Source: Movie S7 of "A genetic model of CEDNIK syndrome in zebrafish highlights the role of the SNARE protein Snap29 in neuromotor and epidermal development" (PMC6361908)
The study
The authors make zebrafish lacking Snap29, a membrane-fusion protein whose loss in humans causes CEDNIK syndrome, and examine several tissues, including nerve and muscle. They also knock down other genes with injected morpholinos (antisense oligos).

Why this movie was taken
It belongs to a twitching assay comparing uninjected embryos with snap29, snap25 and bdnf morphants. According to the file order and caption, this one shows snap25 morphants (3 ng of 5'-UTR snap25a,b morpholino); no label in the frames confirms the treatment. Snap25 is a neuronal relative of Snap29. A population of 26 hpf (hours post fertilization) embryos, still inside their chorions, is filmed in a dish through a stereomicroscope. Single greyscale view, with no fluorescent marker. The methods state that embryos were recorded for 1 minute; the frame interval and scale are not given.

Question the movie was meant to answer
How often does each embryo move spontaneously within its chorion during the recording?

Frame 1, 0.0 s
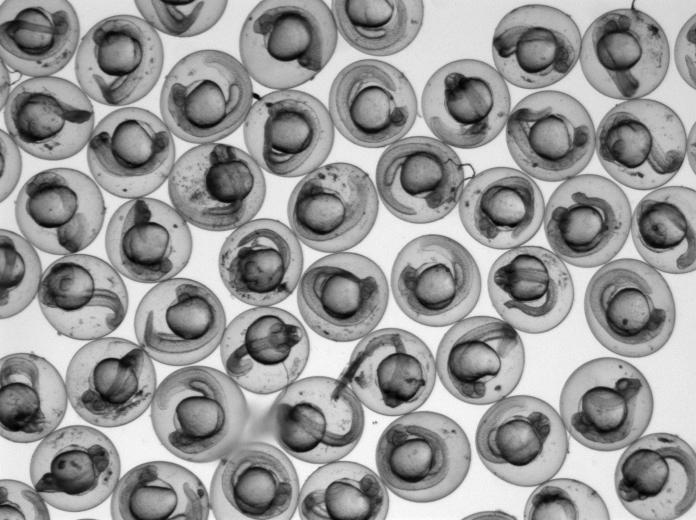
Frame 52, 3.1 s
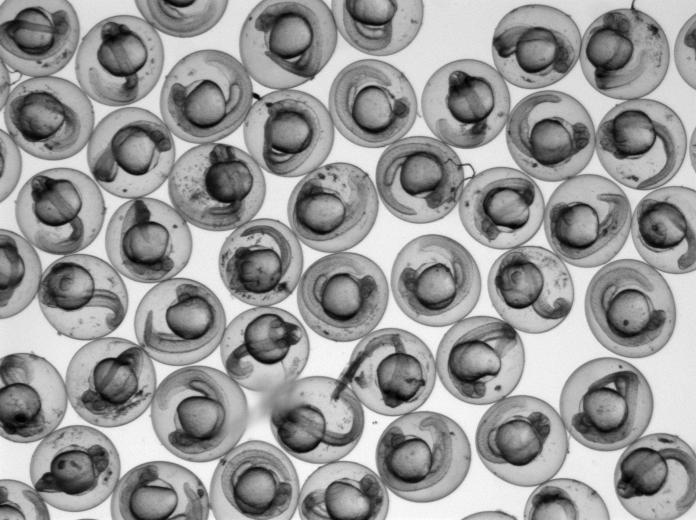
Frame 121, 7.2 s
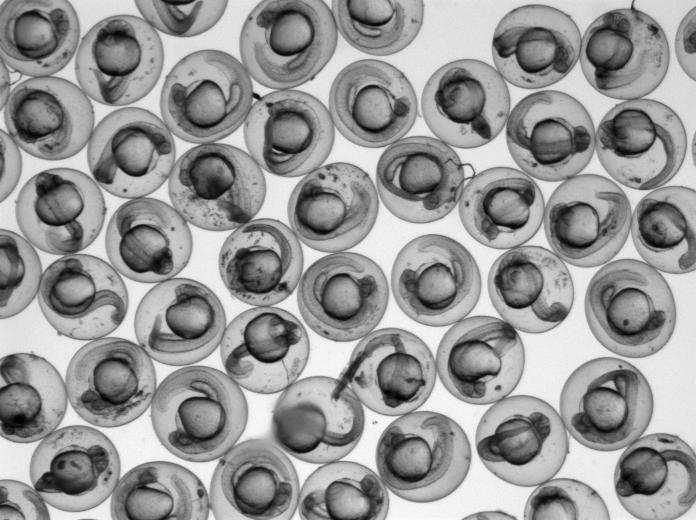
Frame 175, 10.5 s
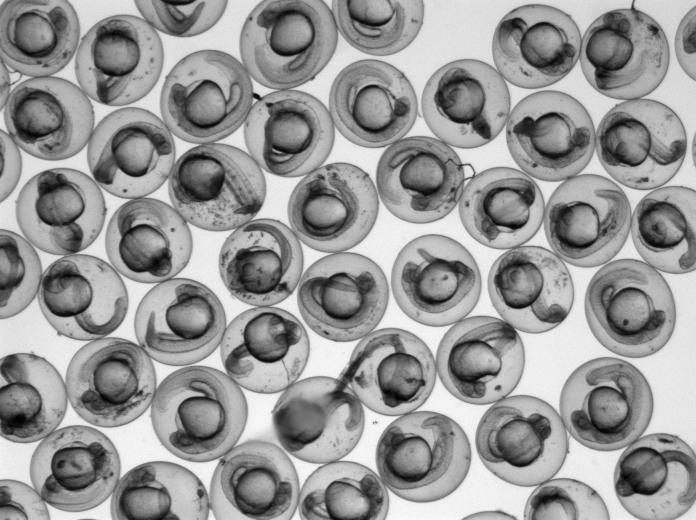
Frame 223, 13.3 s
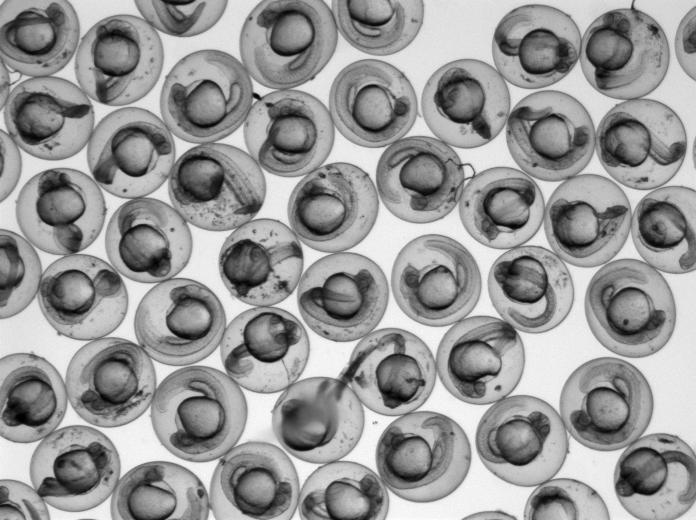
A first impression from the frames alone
Spinal bouts last longer than in both uninjected sets, while bout frequency lies between those sets. My counts give a median bout of 1.2 s against 0.96 s in the uninjected movies, with 15% over 2 s against 2-4%. The mean rate (6.3 per minute) falls between the two control means (4.4 and 8.1). So bout starting looks unremarkable while bout ending looks delayed. Established knowledge: glycinergic inhibition helps terminate and alternate coils, and inhibitory release also needs SNARE fusion. A partial Snap25 loss that affects inhibitory terminals more than the neuromuscular junction is my guess. The identity of the treatment is unconfirmed, and close bouts may merge at about 0.18 s between distinct frames.

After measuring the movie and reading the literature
Longer fish-embryo twitch bouts hold more movement bursts
In one dish of 38 zebrafish embryos, bouts of twitching more often held three or more bursts of movement (about 22% of bouts, against 2-10% in five comparison movies), but the film shows more twitching than the paper plots for snap25-depleted embryos, so the cause cannot be named.

Young zebrafish embryos coil spontaneously inside the chorion. The first reader said coiling bouts in Movie S7 last longer than in both uninjected movies, while their rate lies between them. The causal tests (staging, siblings from one clutch, a control morpholino, recordings of inhibition) cannot be run on these files, and each condition is one dish.

Within that limit the numbers hold. In S7, 33 of 238 bouts exceed 2 s, against 3 of 158 and 11 of 563 in the uninjected sets. Median bout length is 1.20 s against 0.96 s in both, and the rate is 6.3 per minute, between 4.3 and 8.3. Long bouts come from 18 of 38 embryos and survive halved resolution, added noise and a tighter mask. The result depends on definition: without merging short gaps, or at a stricter fixed threshold, S7 and S9 have equal medians.

That dependence shows what is happening. Movement often restarts after a short pause: 33% of gaps are under 0.8 s, against 4.5% in S9 and 22-23% in S3 and S8. Bouts with three or more movement peaks are 22% in S7, 10% in snap29 morphants and 2-6% elsewhere. The last peak decays in 0.60 s in all five movies measured. Isolated unbroken bursts are also slightly longer in S7, so pauses are not the whole story. I did not score which side each coil used. Starting is not plainly normal either, since S7 starts more bouts than S9.

The genetic reading is weak. The paper gives about one twitch per minute for snap25 morphants, with many at zero in Fig. 5C. In S7, 0 of 38 are silent and the median is 6.5. This need not mean a wrong label: S8 and S10 are also busier than their plotted groups, and only S9 matches. Pooled dishes or another counting rule may explain it. Another study found that snap25 knockdown reduces movement.

Chained coils have a known cause at this age: blocking glycine gives triple or quadruple coils. SNAP-25 cleavage can silence inhibitory terminals first in culture. The reader's mechanism is reasonable but untested. Dark heads and debris in S7, against clear heads in S9, make stage, batch or injection stress more likely, although two other injected sets (S10, S5) lack the effect. The paper counts frequency only. I judge the observation confirmed and its cause open.

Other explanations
1. S7 is not the plotted snap25 group (label, dish or pooling), about 25%; compatible with the main guess.
For: 0 of 38 S7 embryos silent, median 6.5, against a plotted snap25 median of 1 with about 19 of 44 at zero by my eye-reading (p about 7e-9); close to plotted snap29 (p=0.22).
Against mislabelling: S8 is also busier than its plotted snap29 group (10 v 7, p=0.022), and S10 has median 6 against a plotted bdnf median near 0. So all three Fig. 5C morphant movies exceed their plots and only S9 matches (p=0.39). A different counting rule or pooled dishes would explain this without a wrong label.

2. Less inhibitory release after partial Snap25 loss, about 12%.
For: glycinergic block gives triple or quadruple coils; BoNT/A silences GABA terminals first and lengthened cultured-neuron bursts from 0.7 to 3.6 s.
Against: snap25 knockdown is reported to reduce movement; 0 of 38 are silent here; treatment unverified. Needed and not possible: inhibitory currents, strychnine, rescue.

3. Measurement artefact, about 5%. Merging gaps is needed for the longer median, but merging up to 0.72 s leaves S9 at 0.96 s; resolution, noise, mask and crosstalk checks did not remove it.

The remaining 8% or so is unassigned.

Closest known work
Nearest opened: PMC8492062, which cites Knogler et al. 2014 (not opened): double coils appear about 24 hpf, last about 1 s, and glycinergic block gives triple or quadruple coils. Same class of movement; differs in cause. Left as new: only that one dish labelled snap25 morphant shows multi-peak bouts with normal final decay.
PMC3581580 (opened): snap25 morpholino reduces SNAP-25 about 50% and strongly reduces twitching at 24 hpf. Same target and assay, opposite activity; passages read give frequency only.
PMC4407583 (opened): BoNT/A disinhibits cultured neurons, longer bursts. Same logic; no embryos.
PMC9669763 (opened): search terms hit only references.
PMC4925712, PMC8523746: not opened.

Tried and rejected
Rejected as causes: repeated frames among those kept; resolution, noise, chorion-edge motion, neighbour crosstalk, drift over the minute; five outlier embryos; slower final decay; chance merging from a high rate, since S3, S8, S10 and S5 have higher rates and fewer long bouts.
Came out against the finding: equal S7 and S9 medians without merging and at baseline+8, no clear difference at 30% of peak, and S8 not clearly different from S7. Came out against a simple mislabel: S8 and S10 also exceed their plots.
Not run: coil side, staging, clutch, S4 and S6.

